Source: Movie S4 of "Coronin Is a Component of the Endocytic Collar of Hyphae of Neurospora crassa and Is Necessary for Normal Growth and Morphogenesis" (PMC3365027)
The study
The authors tag coronin, an actin-binding protein, in living hyphae and examine a strain lacking its gene (Δcrn-1), looking at growth, shape, the actin cytoskeleton and endocytosis.

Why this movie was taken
To follow actin in a living Δcrn-1 hypha. According to the caption, green is Lifeact-GFP, which labels F-actin. Red is FM4-64, a dye that stains the plasma membrane and internal membranes, including the Spitzenkörper (Spk), a vesicle cluster associated with the hyphal tip. Single merged panel, laser scanning confocal; the hyphal tip points left. 59 frames. No clock or scale bar is visible in the frames supplied; the methods give only a general range of scan intervals, 0.5 to 4.5 s, for periods up to 40 min.

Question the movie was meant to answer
In a hypha without coronin, where are the green and red signals, and do their distribution and the shape of the tip change over time?

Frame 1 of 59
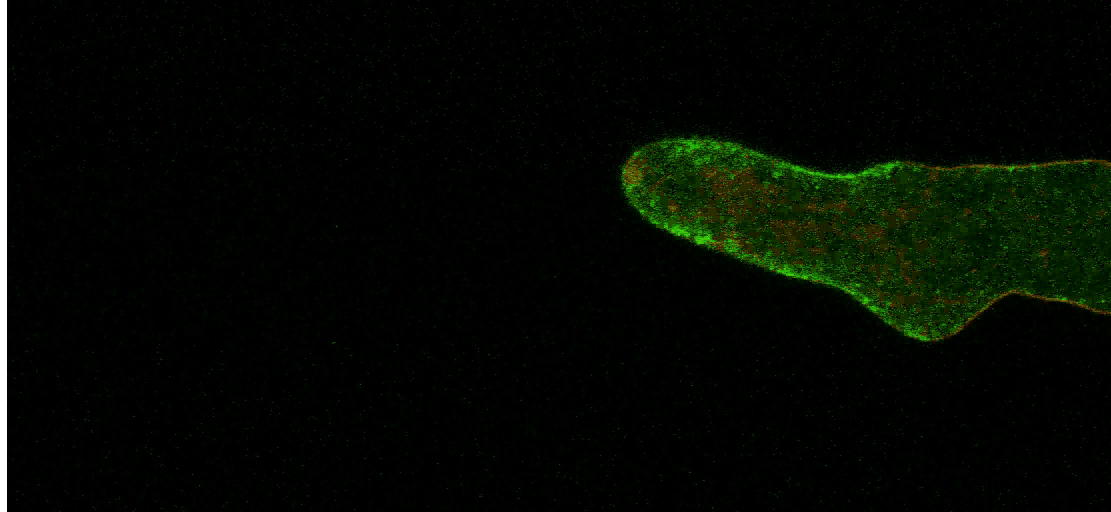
A hypha of Neurospora grows only at its tip: secretory vesicles gather in the Spitzenkörper, fuse with the apical membrane and deliver wall-building enzymes, so the Spitzenkörper's position steers growth. In wild-type hyphae, F-actin is known to sit in the Spitzenkörper and in a collar of cortical patches just behind the apex, where endocytosis is thought to retrieve excess membrane. Coronin binds F-actin and works with Arp2/3 and cofilin in other organisms to organise and turn over branched actin. This hypha lacks it, so the movie tests whether the cortical actin and the tip keep their order.

At the start the cell is still polarised, with a small FM4-64-stained spot at the extreme apex, probably the Spitzenkörper, and more stained internal membranes along the core behind it. Lifeact-GFP shows F-actin concentrated at the cortex, but it begins almost at the apex and runs unevenly far back along both flanks, rather than forming a compact collar. It reaches a bulge on one side, beyond which FM4-64 dominates the cell edge. The bulge and uneven width suggest that growth was earlier misdirected or swelled sideways, though an abandoned branch is possible. One frame cannot show whether the tip is advancing.

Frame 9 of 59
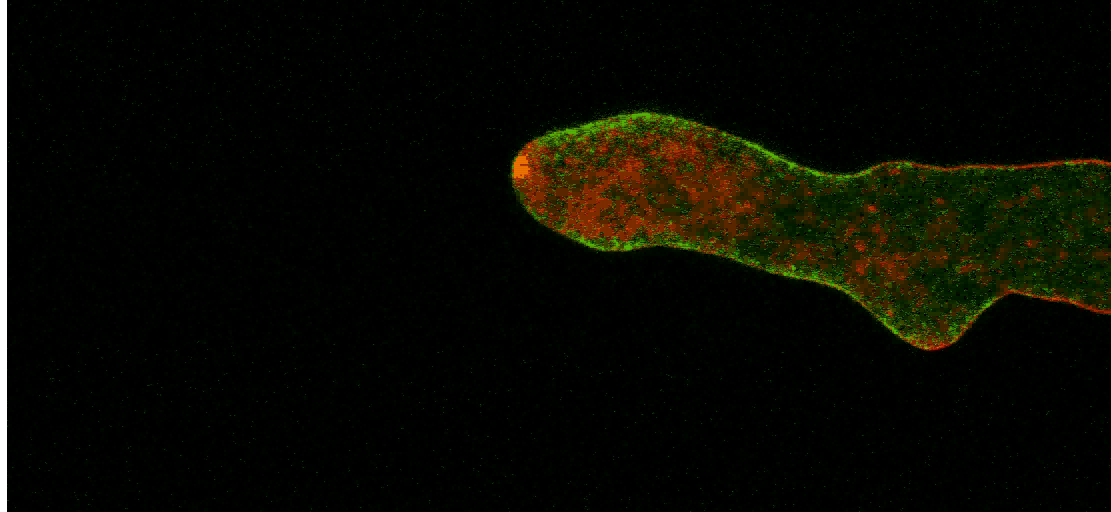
The hypha is growing: its apex advances by roughly one cell width, steadily, while most of the older wall stays put. The organisation of the tip is less steady. The apical FM4-64 spot fades into a diffuse apical haze, and the tip becomes blunt and swells as it advances. A compact spot then re-forms slightly off-axis, with Lifeact overlapping it, and only the extreme apex begins to sharpen around it; the dome behind is still broad. This sequence fits a Spitzenkörper that temporarily loosens, so that vesicles probably fuse over a wider area of membrane, then refocuses. The spot could also have briefly left the focal plane, but the blunting of the apex while it is missing argues against that alone.

Lifeact-GFP still marks F-actin along both flanks, now mostly as a thin cortical layer behind the refocusing apex. The older side bulge also extends slightly, and FM4-64 rises at its crown but not on its flanks as the interval ends, so membrane traffic may be concentrating there. Earlier, FM4-64 brightens abruptly throughout the cell, including the distant plasma membrane, so a detection change is possible and this cannot be read as faster endocytosis.

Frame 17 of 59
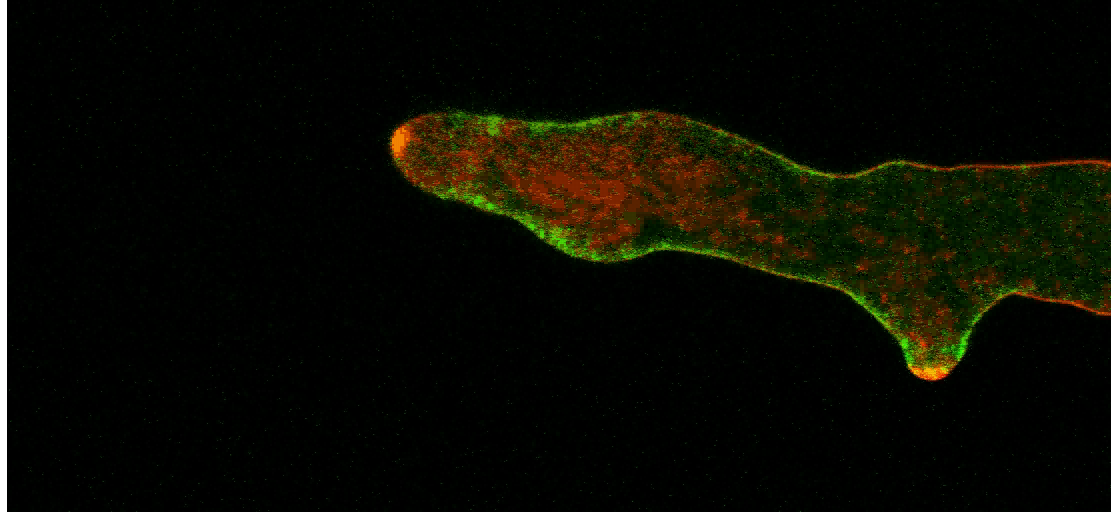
The hypha now grows at two sites: the side bulge polarises into a new tip, so it is better read as a nascent branch than as leftover swelling. A thin FM4-64 layer already lines the crown as this interval opens. Lifeact-GFP then fills the crown for about two frames, a much stronger FM4-64 cap builds there, and Lifeact leaves the crown for the flanks; only then does the bulge lengthen into a narrow protrusion. In wild-type Neurospora branches, endocytic patches likewise form an apical cap before moving back into a collar as elongation quickens (PMC12387980), so this step apparently does not need coronin. The two signals alternate at the crown, so this hypha does not show whether actin or vesicles mark the site first.

At the main apex, the Spitzenkörper disperses for only about one frame, then returns as a compact spot where Lifeact and FM4-64 overlap, consistent with F-actin within the vesicle cluster. It later flattens against the membrane and shifts off-axis. The apex advances throughout, so secretion probably continues when the cluster loosens. Growth narrows after refocusing and leaves the earlier swelling behind. F-actin patches persist unevenly over that swelling and thin out near the apex, so polarity recovers without coronin but appears unstable.

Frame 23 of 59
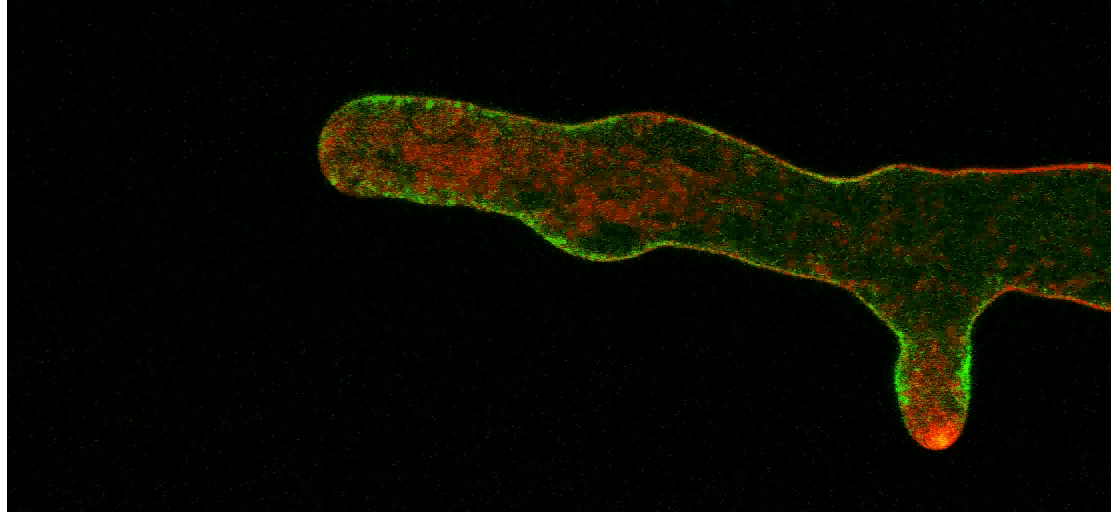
The two tips now behave differently: the branch is established and speeds up, while the main apex loses its focused vesicle supply. Its Spitzenkörper fades within a frame or two and no compact spot returns; FM4-64 is diffuse behind a broad, blunt dome. The main tip's advance per frame falls to less than half, yet by the last frame it is back almost to its starting value with the vesicles still dispersed. Diffuse vesicles therefore probably still fuse over a wide apical area, and a compact Spitzenkörper is not required for rapid extension, at least briefly. F-actin patches reach the shoulders of this dome, and Lifeact briefly spreads into the cytoplasm near the apex, so the actin-poor zone shrinks.

The branch keeps a strong FM4-64 cap, overlapped at first by Lifeact, that ends as a compact apical spot, probably its own Spitzenkörper. F-actin lines both flanks just behind it, resembling the wild-type collar. Hyphae lacking coronin can therefore build this arrangement, at least for a time; the defect may lie in maintaining it. The tips could be competing for vesicles, but the main apex had already dispersed its cluster before this branch formed.

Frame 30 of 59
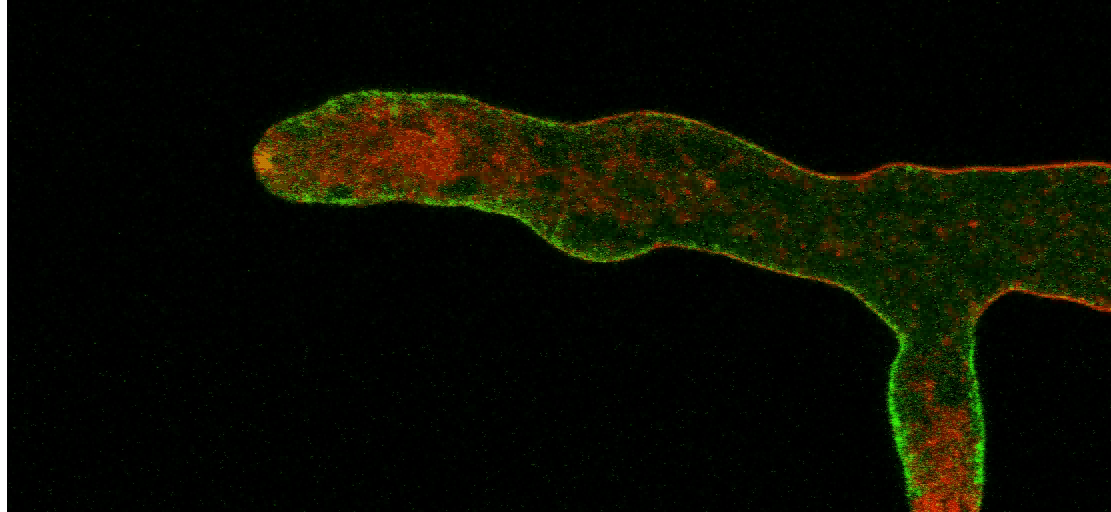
The main apex rebuilds its Spitzenkörper and regains direction. While its vesicles stay dispersed, the dome's advance falls to about a third of its earlier rate. F-actin then thickens on one shoulder, a small FM4-64 focus appears at the apical membrane, and within about two frames this becomes a compact spot rich in both FM4-64 and Lifeact. The tip narrows and its advance recovers as the spot assembles, as expected if secretion is again concentrated on a small area. The recovery is fragile: the spot soon dims and spreads, and the apex rounds. F-actin stays over the shoulders left behind, so each cycle probably adds another swelling.

The branch grows steadily until its tip leaves the field. While it is in view its rate hardly changes as the main apex slows by half, and the first faint focus returns before the branch has slowed, so competition for vesicles alone is a weak explanation. The compact main spot forms only once the branch tip is out of sight, however, so some competition cannot be excluded. F-actin now lines the branch flanks back to near its base, so the earlier collar-like arrangement was not maintained as a compact band.

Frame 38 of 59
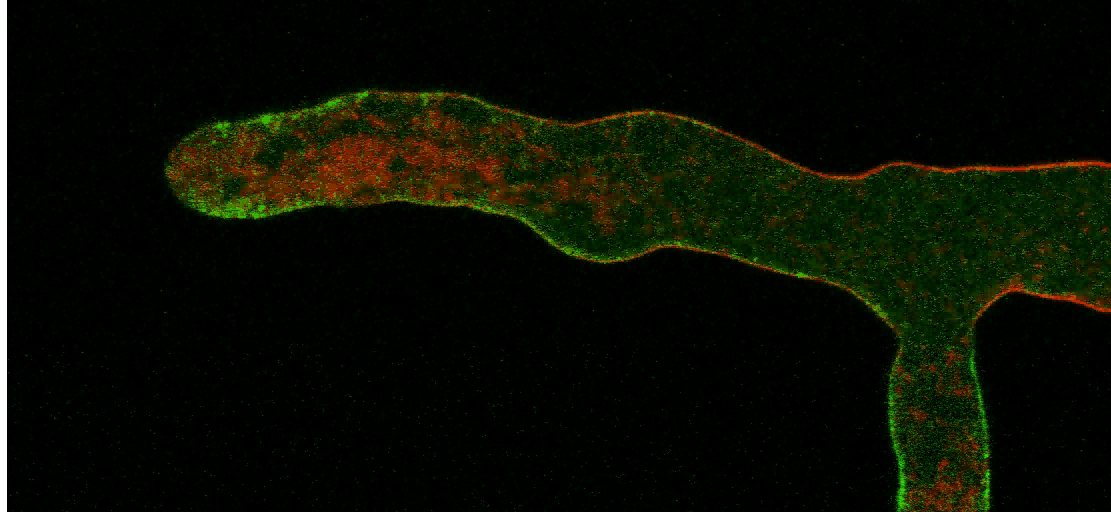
The main tip repeats the cycle of losing and regaining its Spitzenkörper, now faster. The apical spot disperses within about three frames, returns as a compact FM4-64 cap for about two, then spreads into haze again. The apex keeps advancing fairly steadily, with its largest step as the cap re-forms, so brief dispersal seems to disturb direction and shape more than speed; the earlier slowdown came with a longer loss.

F-actin shifts with the cycle. Patches first thicken on one shoulder, then gather on the opposite one, close to the apex, where the dome bulges outward as the spot is lost. Endocytosis and secretion are therefore probably unevenly balanced around the tip, though actin could simply be following the shape change. Some patches lie inside the cytoplasm.

F-actin thins over older swellings and the branch base while FM4-64 persists at their edges, so, refining my earlier note, the actin left behind is slowly cleared. Without coronin, actin turnover evidently continues but its placement is unstable.

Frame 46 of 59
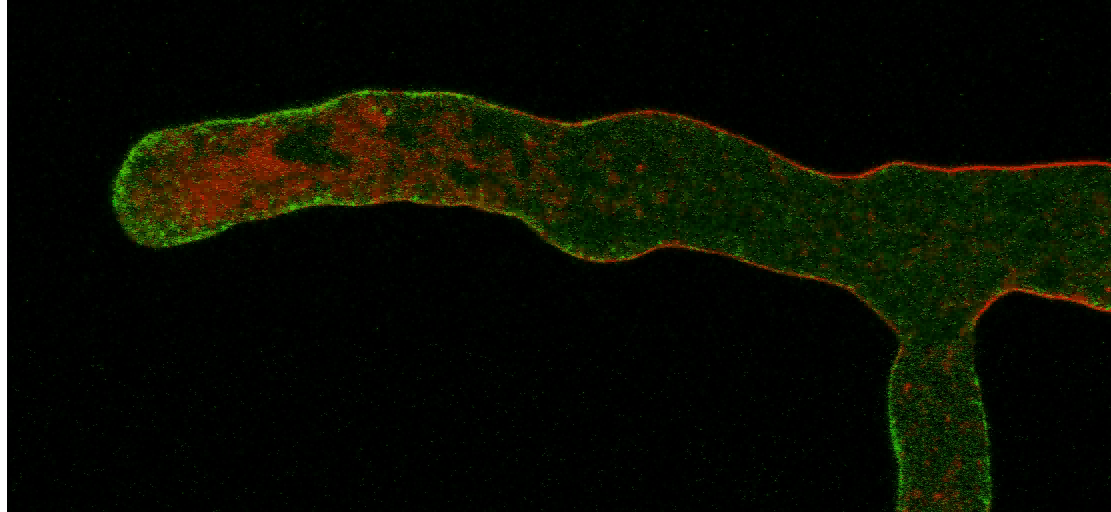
The main tip loses its polarity again, and this time F-actin spreads over the apex itself after growth slows. A small FM4-64 focus with overlapping Lifeact forms briefly off-axis, on the shoulder where actin patches had gathered and then thinned. The dome bulges toward that side, as expected if vesicles fuse there. The focus broadens in the next frame and is gone by the one after, and the apex's average advance then falls to less than half.

Lifeact next thickens on the opposite shoulder and, a few frames later, extends around the whole apical cortex, while the FM4-64-rich membranes end up behind this actin layer. Growth has already slowed before the actin cap is complete, which favours actin filling in because secretion has weakened; once there, endocytic patches could still help keep the apex from refocusing. In a wild-type hypha from the same study, coronin-labelled patches also covered the apex while the FM4-64 spot was absent and cleared when it returned, so this invasion does not itself require loss of coronin. Speed drops soon after the focus is lost, so my earlier suggestion that only prolonged dispersal slows growth was too strong.

F-actin keeps fading from the older swellings and branch base, consistent with continued turnover.

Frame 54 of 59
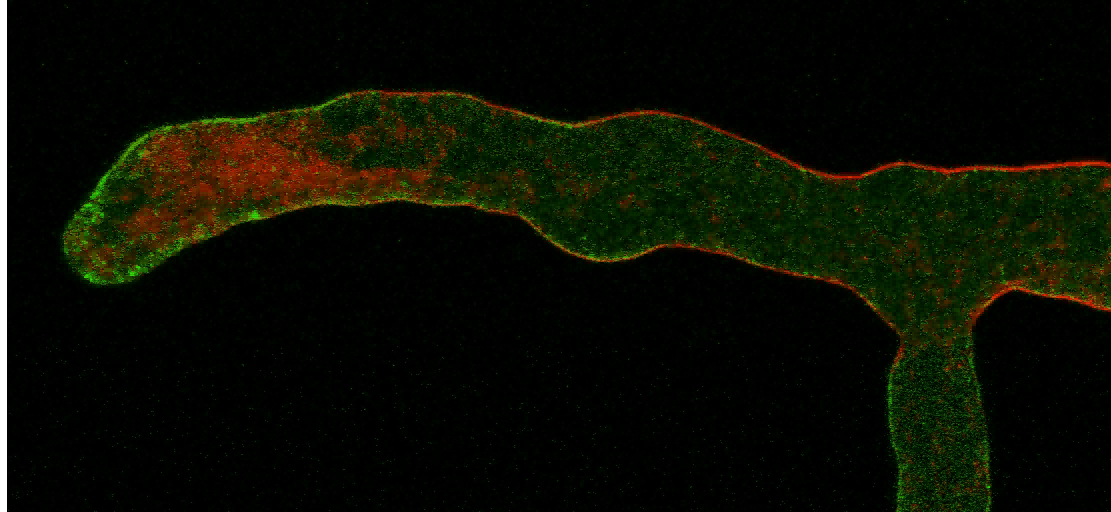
The main tip repolarises in a new direction, turning toward the side that bears the branch. The actin cap opens first at one corner of the blunt apex: Lifeact patches clear there while F-actin stays thick along the opposite shoulder, and in the same frame a broad, weak FM4-64 arc reaches the cleared membrane and that corner begins to advance. About two frames later the FM4-64 condenses into a compact spot with some Lifeact, probably the Spitzenkörper. The dome narrows around it and advances about one and a half times as fast as under the actin cap, as expected if secretion is concentrated at the site.

F-actin clearing precedes the compact spot but not the arrival of FM4-64, so patches may have made way for vesicles, or secretion starting there may have displaced them. The apical actin cap is therefore reversible, not a lasting block to growth.

The spot loosens within about two frames, the advance falls back by about half, and actin patches reoccupy the new apex only as that slowing completes. That order again suggests that actin fills in once secretion loses focus. Without coronin, the tip can re-establish polarity but does not hold it, so each recovery may set a different axis.

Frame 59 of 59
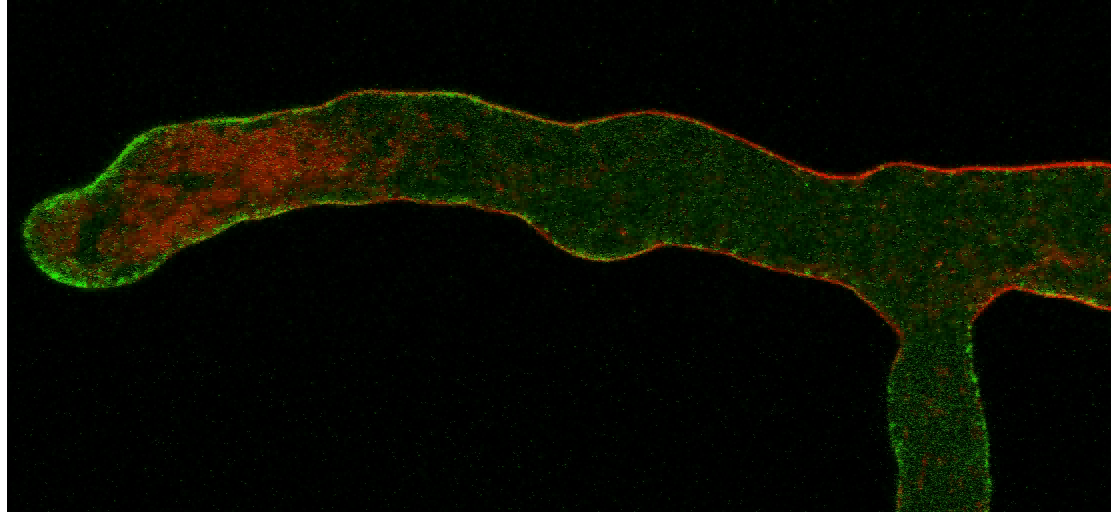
The main tip turns again, back away from the branch-bearing side, and swells into a rounded bulb after another short-lived refocusing. F-actin patches thin on the shoulder facing away from the branch while they thicken on the opposite one. A small FM4-64 focus forms on the thinned side, without the Lifeact enrichment seen in earlier spots, and persists for about two frames. That side then bulges outward in the fastest step of this interval and the actin-rich side barely moves, so expansion again favours membrane that has vesicles and few patches. The focus is probably a weak, transient Spitzenkörper; when it disperses, only diffuse FM4-64 fills the bulb, partly separated from the membranes behind by a dye-poor zone.

The advance then falls to less than half. It slows while cortical Lifeact at the apex is still thin; only later does F-actin strengthen along the concave flank and extend around most of the apex. This order supports actin filling in after secretion weakens, though one focal plane could miss earlier patches.

The movie ends mid-cycle: without coronin, the hypha still assembles actin and grows, but cannot keep actin patches and vesicles stably positioned, leaving an uneven, wandering cell.

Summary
A Neurospora hypha grows by fusing vesicles at its apex, and the Spitzenkörper focuses that supply and so sets direction. In wild type, a subapical collar of actin patches is thought to retrieve excess membrane. This hypha lacks coronin; it still assembles F-actin and advances throughout, but its tip repeatedly loses and regains focus. Times are frame numbers because the scan interval is unknown. In frames 1–17, the apex swells as its FM4-64 spot disperses, then narrows after the spot returns, and a side bulge becomes a branch. The main tip is blunt and slower around frames 19–21, speeds up by frame 23 without a spot, slows again, and refocuses by frame 29. Around frames 30–41 it disperses and refocuses twice more. By frame 46, growth has slowed and F-actin covers the apex. Around frame 50 the tip repolarises toward the branch-bearing side, loses focus by frame 54, then briefly refocuses away from the branch (frames 55–56) and ends as a rounded, actin-lined bulb. Each cycle probably leaves another swelling, from which F-actin gradually fades.

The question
Yes, both distributions and the tip's shape change. Lifeact-GFP marks cortical patches that extend unevenly along the flanks, shift between shoulders and sometimes cover the apex (frames 46, 59). FM4-64 marks the plasma membrane, subapical membranes and an intermittent apical spot, probably the Spitzenkörper, where Lifeact usually overlaps (frames 13, 29) but not in the last, weak focus (frames 55–56). The advance averages about one and a half times as much in frames with a focus as in frames without, although the tip can briefly advance fast with dispersed vesicles (frame 23). It tends to become blunt, swell or turn when the focus is lost. The movie answers this descriptive question clearly for one hypha. It answers only partly why: it has one focal plane and no direct measure of endocytosis or secretion. The study's companion movies help: wild-type hyphae keep coronin patches in a collar, but in one wild-type hypha patches also cover the apex while the spot is absent. The mutant may differ in how often this happens, which cannot be compared without scan intervals.

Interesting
First, patches cleared from one corner of the apex in the same frame that weak FM4-64 and growth appeared there, two frames before a compact spot formed (frames 48–50), yet they covered the apex only after growth had weakened (frames 42–46, 52–54, 57–59). This fits secretion keeping patches out, and wild-type branches also move patches from apex to collar as elongation quickens (PMC12387980). Confidence is moderate; fast 3D imaging of Lifeact with an exocyst marker, plus local actin disruption, would test the order.

Second, the new branch passed through a Lifeact-rich crown and then a collar with an FM4-64 cap (frames 11–17), as in wild type, and grew steadily while the main tip faltered. Coronin may matter more for holding a collar than for building one. FM4-64 and Lifeact alternated at the crown, so which marks the site first is open. Confidence is low, from one branch; imaging many branches with a polarity marker would help.

Third, the main apex's average advance in frames 47–59 was about 60% of that in frames 2–17, and the area it added per frame was under half. Instability may accumulate, or the branch may drain supply, but photodamage is possible. Confidence is good for the slowing and low for its cause; low-light imaging of unbranched mutant and wild-type hyphae would separate these.

